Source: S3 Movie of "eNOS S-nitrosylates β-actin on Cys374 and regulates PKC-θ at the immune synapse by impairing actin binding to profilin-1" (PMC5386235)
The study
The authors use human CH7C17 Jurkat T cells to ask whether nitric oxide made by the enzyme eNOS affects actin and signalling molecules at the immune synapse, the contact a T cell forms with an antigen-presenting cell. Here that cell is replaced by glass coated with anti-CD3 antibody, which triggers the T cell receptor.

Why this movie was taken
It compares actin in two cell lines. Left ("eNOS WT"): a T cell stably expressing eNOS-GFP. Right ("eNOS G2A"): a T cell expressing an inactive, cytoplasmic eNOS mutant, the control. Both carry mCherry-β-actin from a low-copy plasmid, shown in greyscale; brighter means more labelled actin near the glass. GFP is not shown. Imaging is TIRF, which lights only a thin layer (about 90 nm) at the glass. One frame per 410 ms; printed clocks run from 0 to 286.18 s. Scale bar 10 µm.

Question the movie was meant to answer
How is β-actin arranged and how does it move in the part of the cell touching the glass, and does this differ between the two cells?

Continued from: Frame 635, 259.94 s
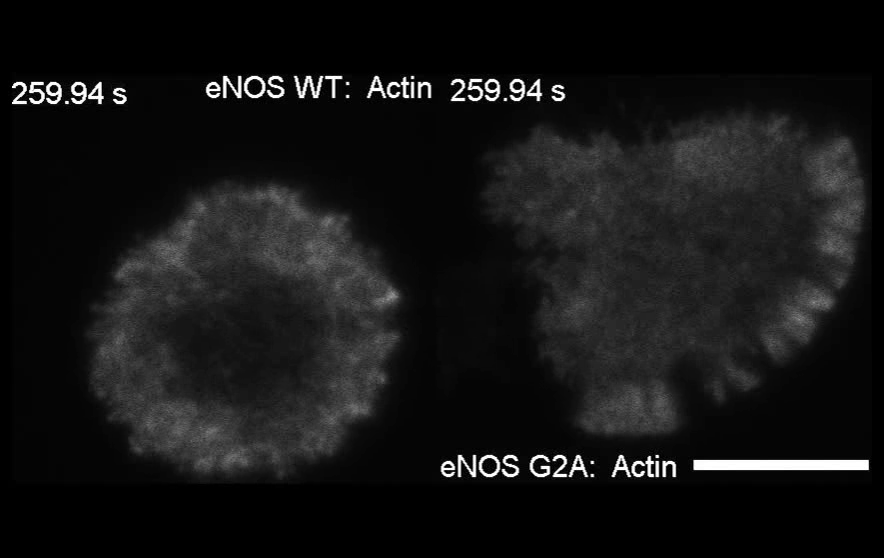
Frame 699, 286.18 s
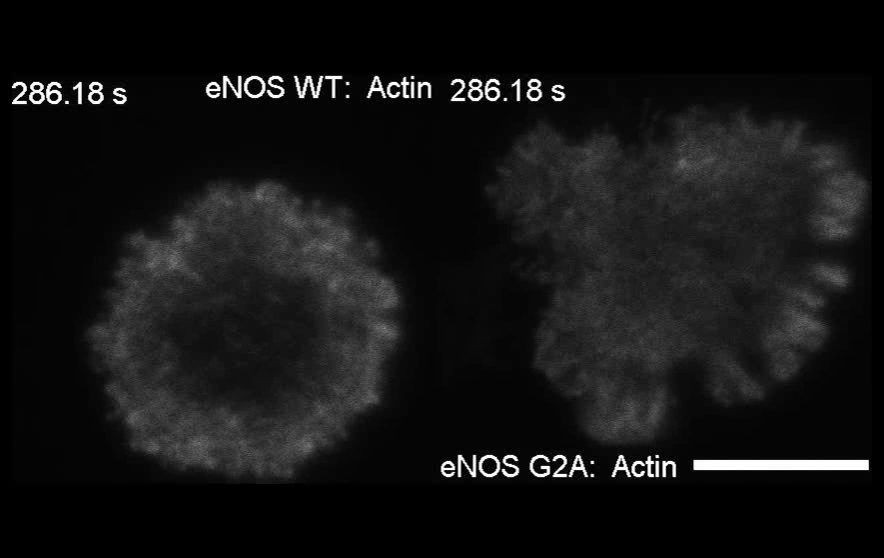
The G2A cell again breaks a rim that had been nearly continuous, although the rest of that side keeps advancing. On its right flank, actin thins by 277 s, and by 282 s a gap over 1 µm wide opens, with the edge indenting by about 1.4 µm while dense wedges persist on either side. Local disassembly probably precedes retraction, though lifting from the glass could contribute. The lower-right margin beyond the gap meanwhile gains roughly 0.6–0.9 µm, supporting my suggestion that assembly favours this side. There, a thin edge band encloses a dark pocket at 277 s, which fills by 286 s, consistent with membrane-proximal assembly feeding inward flow. The bottom block advances about 0.4 µm and the lower-left margin partly re-extends.

The eNOS WT cell keeps its dim centre and its width near 17–18 µm. Its right-margin focus lengthens along the edge at 264 s, then merges into the mesh by 269 s; small foci later return around the rim.

The WT cell ends with a concentric actin ring, the G2A cell with a lobed, interrupted rim. That fits an eNOS effect, but single cells of probably different contact ages cannot establish it.

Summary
A Jurkat T cell whose receptors bind anti-CD3 spreads by assembling actin at its edge, probably through Arp2/3. Older network moves inward and disassembles.

At 0 s the eNOS WT cell touches the glass in separate patches over about 10–12 µm. New patches start at its margin, then join into a nearly complete ring by 48 s, about 14 µm across. The cell reaches about 17 µm by 152 s and gains little afterwards. A dim centre rounds up from about 140 s, then widens gradually to the end, from roughly 5 to 9 µm, leaving a broad ring.

The G2A cell, already about 18 µm across, gains nearly half its contact area by about 120 s, then keeps that area while shifting: its right side advances about 3–4 µm in all, and its lower-left margin withdraws. Its rim repeatedly opens and closes gaps, ending in lobes and wedges.

Rim actin flows inward in both cells throughout.

My early readings, that the G2A contact was nearly steady and that patchiness marked the WT cell, did not hold.

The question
The movie answers partly. In both cells, actin concentrates at the rim, protrudes locally and turns over within seconds to tens of seconds. At 48 s they look alike, and the G2A interior is still broadly dimmer than its rim. They diverge late: the WT cell has a rounded contact with a dim centre inside a broad mesh, whereas the G2A cell has discrete wedges, gaps and an even interior.

Inward flow just behind the edge differs modestly. In the WT cell it is similar all round, typically 0.04 µm/s before 122 s and 0.03 µm/s after. In the G2A cell it is uneven: the fastest tenth of tracked features reach about 0.09 µm/s, against 0.06–0.07 in the WT cell, and its right and lower rim averages about 0.05 µm/s after 122 s. This fits active eNOS slowing rim flow. But one cell per line, unequal starting stages, overall dimming (probably bleaching) and the G2A cell's lopsided shape mean it cannot establish an effect.

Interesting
1. Both cells close rim gaps with a thin edge band that encloses a dim pocket, which then fills (WT upper cleft, 113–122 s; G2A, 116–122 s and 277–286 s). Nucleation may spread sideways along the membrane before network fills behind it. I am confident of the sequence, less of the cause, since membrane could be settling. Two-colour TIRF of WAVE2 and a membrane marker, with acute Arp2/3 inhibition, would test this.

2. The G2A cell loses symmetry, advancing on one flank, where late flow is fast, and withdrawing on the other while its notch persists. It may be shifting toward a motile contact (kinapse). The asymmetry is clear; a link to eNOS is a guess. Longer tracking of many cells, with myosin II inhibition and an NO donor, could test it.

3. The WT centre does most of its widening after spreading has stopped, so central clearing may be controlled separately from protrusion. I am moderately confident, because lifting could contribute. Interference reflection would report membrane height, and photoactivated actin would measure central turnover.

